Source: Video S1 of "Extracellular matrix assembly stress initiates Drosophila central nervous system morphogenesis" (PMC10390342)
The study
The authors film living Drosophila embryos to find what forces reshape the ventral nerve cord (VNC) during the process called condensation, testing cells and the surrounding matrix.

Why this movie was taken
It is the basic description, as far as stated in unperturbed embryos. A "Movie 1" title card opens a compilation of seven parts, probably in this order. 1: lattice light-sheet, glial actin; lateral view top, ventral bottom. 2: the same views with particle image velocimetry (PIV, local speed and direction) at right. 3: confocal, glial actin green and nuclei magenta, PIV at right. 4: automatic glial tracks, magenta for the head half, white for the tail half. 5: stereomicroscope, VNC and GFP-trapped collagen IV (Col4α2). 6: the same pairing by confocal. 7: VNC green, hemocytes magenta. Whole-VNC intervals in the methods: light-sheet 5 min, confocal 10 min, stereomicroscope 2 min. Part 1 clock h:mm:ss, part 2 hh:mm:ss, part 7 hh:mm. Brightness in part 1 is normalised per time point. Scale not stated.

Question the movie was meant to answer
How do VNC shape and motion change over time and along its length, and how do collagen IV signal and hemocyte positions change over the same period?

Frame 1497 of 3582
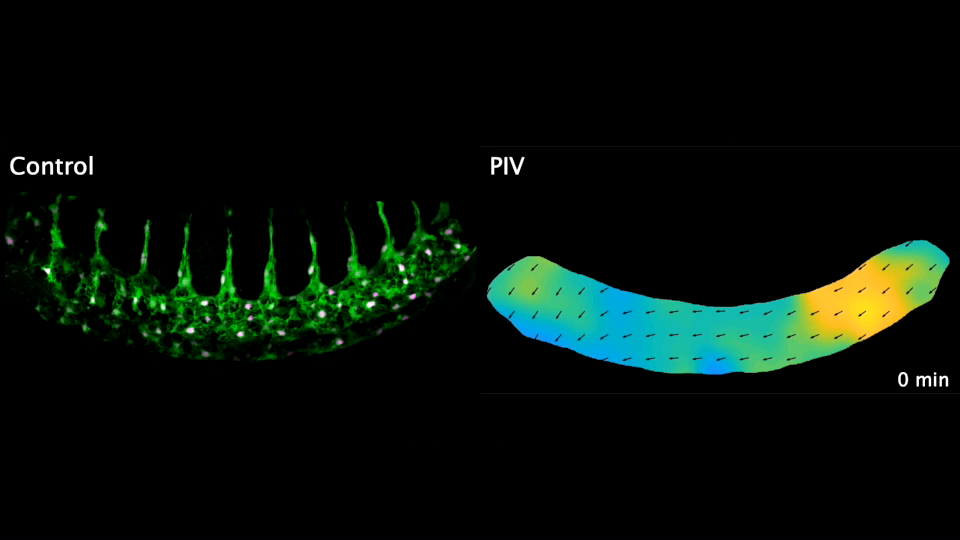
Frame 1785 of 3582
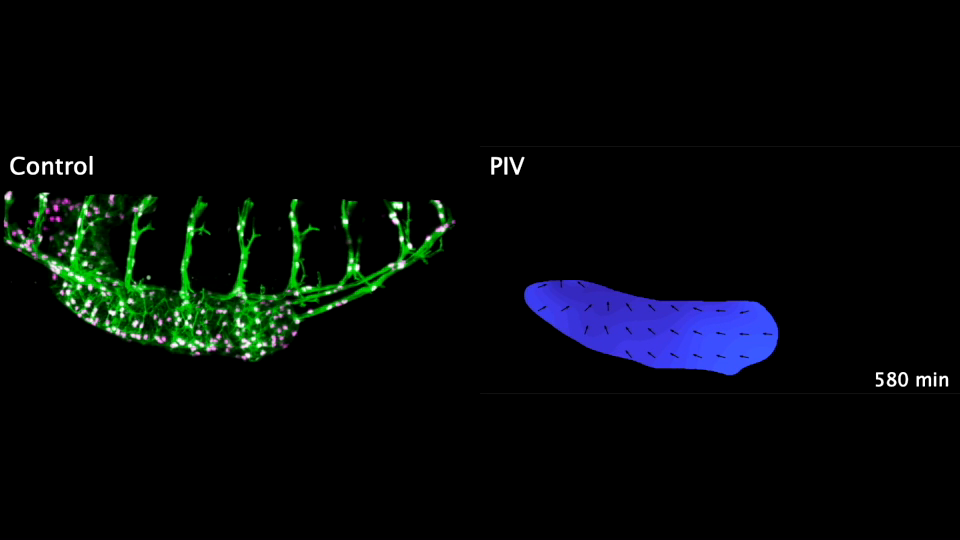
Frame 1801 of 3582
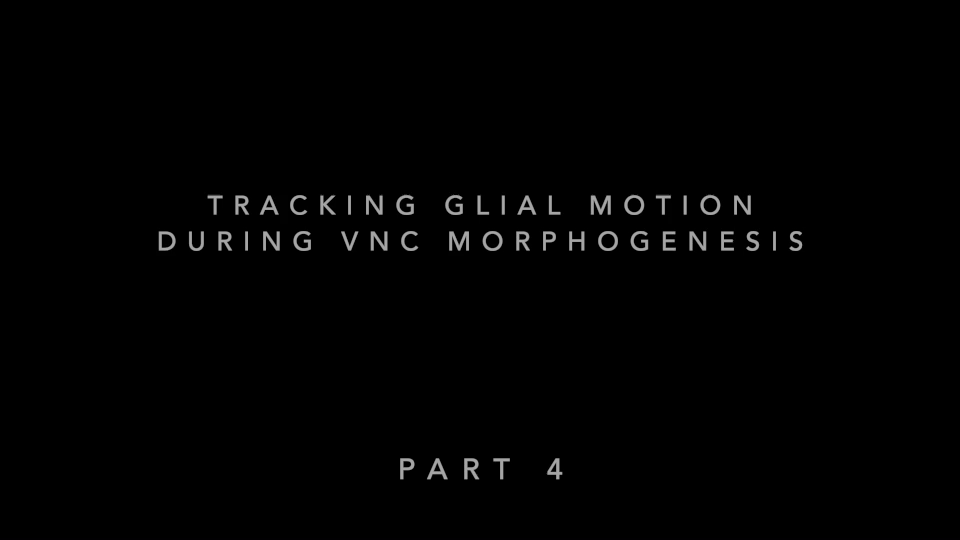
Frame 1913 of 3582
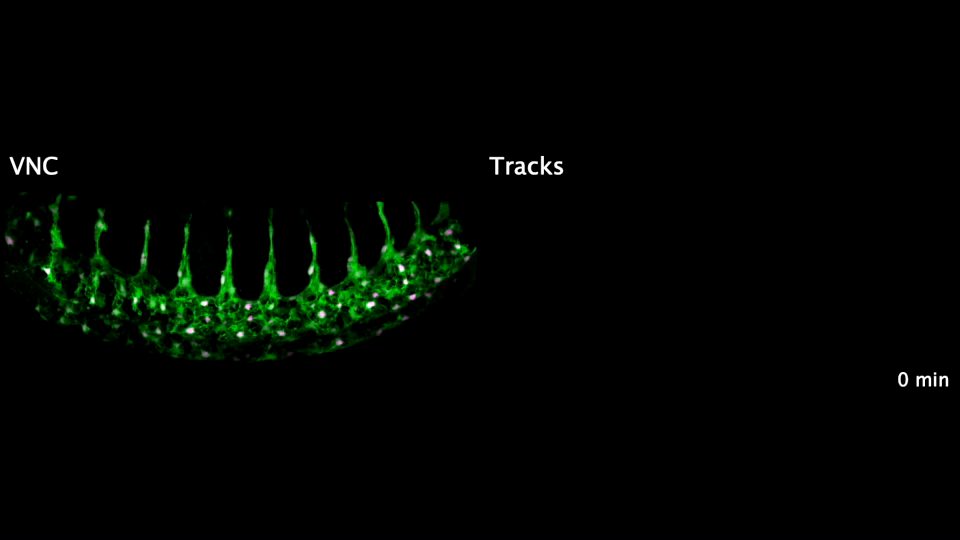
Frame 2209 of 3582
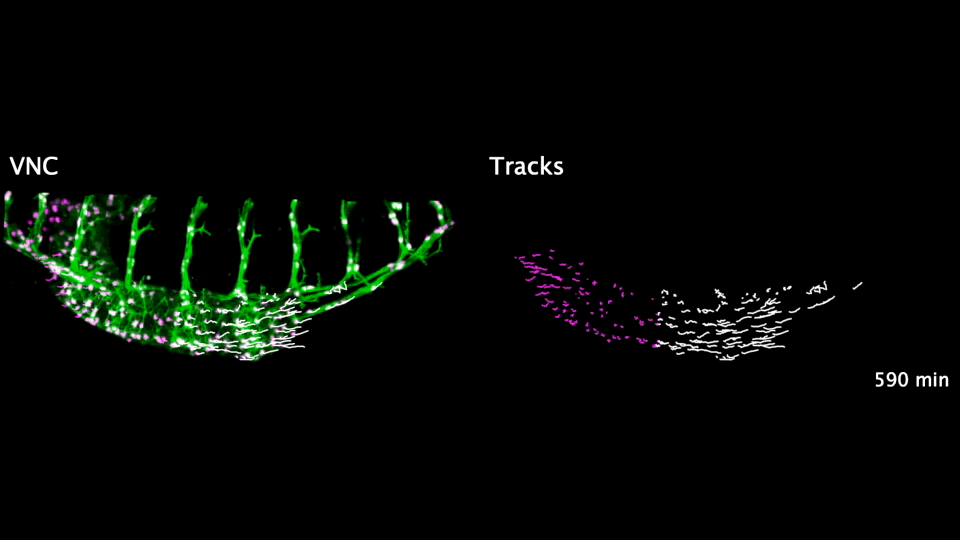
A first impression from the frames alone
The cord loses much of its length without clearly becoming deeper or wider. Seen: the velocimetry outline loses close to half its length between 80 and 580 min, but its depth by eye rises only slightly. In ventral views of other embryos, cord width also changes little as length falls. Inference: a tissue of constant volume should thicken visibly, so the cord may lose volume through cell death and clearance, loss of fluid or extracellular space, or tighter neuropil packing. Established: neural cells die in the embryonic cord and hemocytes and glia clear them. Caveats: depth and width come from different embryos, the outlines are masks of glial signal that need not mark the cord surface, and embryo roll alters apparent width.

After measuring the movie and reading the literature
Fly nerve cord thickens first, shrinks later
As a fly embryo's nerve cord shortens it first gets thicker at nearly constant volume and only later loses volume, which the source paper already measured in four embryos in three dimensions.

The cord does lose nearly half its length, but 'without becoming deeper' is only the comparison of end points, and the paper already reports the real pattern.

What speaks against my reading comes first. Early thickening appears in 2 of 3 unperturbed embryos I measured. The third, the mmc3 control, thins from 52 to 41 px while shortening little. The mmc4 light-sheet clip that seemed to repeat the thickening is the same recording as main part 2, so no other movie gives an independent repeat. None of these projections yields a volume, and embryo roll could not be controlled.

What is seen: in the confocal side view the outline shortens from about 450 to 261 px between about 80 and 580 min. Its depth rises from about 66 to 75 px by 215-260 min and falls to about 60. Two measures that depend less on the outline agree: the raw ventral edge goes from 51-54 to 67-68 to 46-55 px, and the spread of glial nuclei from 43-49 to 62-65 to 42-49 px. In the light-sheet embryo, filmed from both sides, depth rises from 50-53 to 62-77 px; its width gain includes a sudden step that looks like mask drawing. Width in parts 6 and 7 could not be settled.

What the paper shows: it states that the first phase is isovolumetric and the second loses volume. Figure 1C plots this for four embryos. By eye, volume goes 1, 0.94, 0.61 and length times width times height 1, 0.91, 0.65. So the first reader's inference of real volume loss holds for the second phase, on the paper's four embryos rather than on my pixels, and fails for the first.

One conflict stays open. Late depth falls in the single confocal embryo I could follow past 500 min, whereas Figure 1C height rises slightly and the stage 15 and 17 cross-sections in Figure S4F also show a slightly larger cord late. Roll or an unusual embryo is the likeliest reason, but I did not test it.

The cause of the late volume loss is untested here and in the passages I read. Clearance of dying neurons, loss of fluid and tighter packing all remain possible, and I have no evidence to rank them. The paper's proposal that collagen stress drives the first phase, with cells more active later, concerns force, not where the volume goes.

The finding is half right, half misdescribed, and in print from the movie's own authors.

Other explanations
1. Mask, roll or marker artefact accounts for the apparent volume loss: about 10-15%. For: outlines carry a margin, part 2 width jumps, part 3 and Fig 1C disagree on late depth, and the paper's surface is also built on the glial channel. Against: the 3D surface loses about 40% in 4 of 4 embryos by eye, and nuclear spread and raw edge agree with the outline in part 3.
2. Volume lost steadily from the start: about 5%; Fig 1C stage 1 to 2 is ns, though n=4 cannot exclude a small loss (0.94 by eye).
Causes of the late loss, none tested here or in the passages read, so I give no ranking: (a) cell death and clearance, (b) loss of fluid or extracellular space, (c) tighter neuropil packing.

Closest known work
Nearest, opened: PMC10390342 (the source). Same: length falls, late width unchanged, volume falls late. It differs from the first reader by showing early height and width gain at constant volume. Nothing is left as new except that the cause of the late loss is untested in what I read. PMC9905486 (opened at passages): condensation failure after JNK change, by length and internodal distance; no volume in the returned passages. PMC10006210 and PMC4669801 (not opened, search openings only): glial clearance of dying embryonic neurons. Older papers on apoptosis and condensation are memory leads; my searches did not return them.

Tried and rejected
Mmc4 part 1 as a repeat: rejected, same recording as main part 2. mmc3 control: kept as a measurement against early thickening in 1 of 3 embryos. mmc3 mutants: dLaminin 58 to 54 to 60 px, dPerlecan 62 to 49 to 55, dCol4 57 to 44, no-hemocyte level at 42-43, hemocyte Rac DN 42 to 39 to 42; none serves as a clean negative. Part 6 width failed twice. Band-percentile depth in part 3: noisy because of nerve roots; its middle and tail bands fall late but the head band does not. Nuclear count as density: rejected, detection follows brightness. My earlier preference for fluid loss or packing over cell death is withdrawn: no measurement supports it.

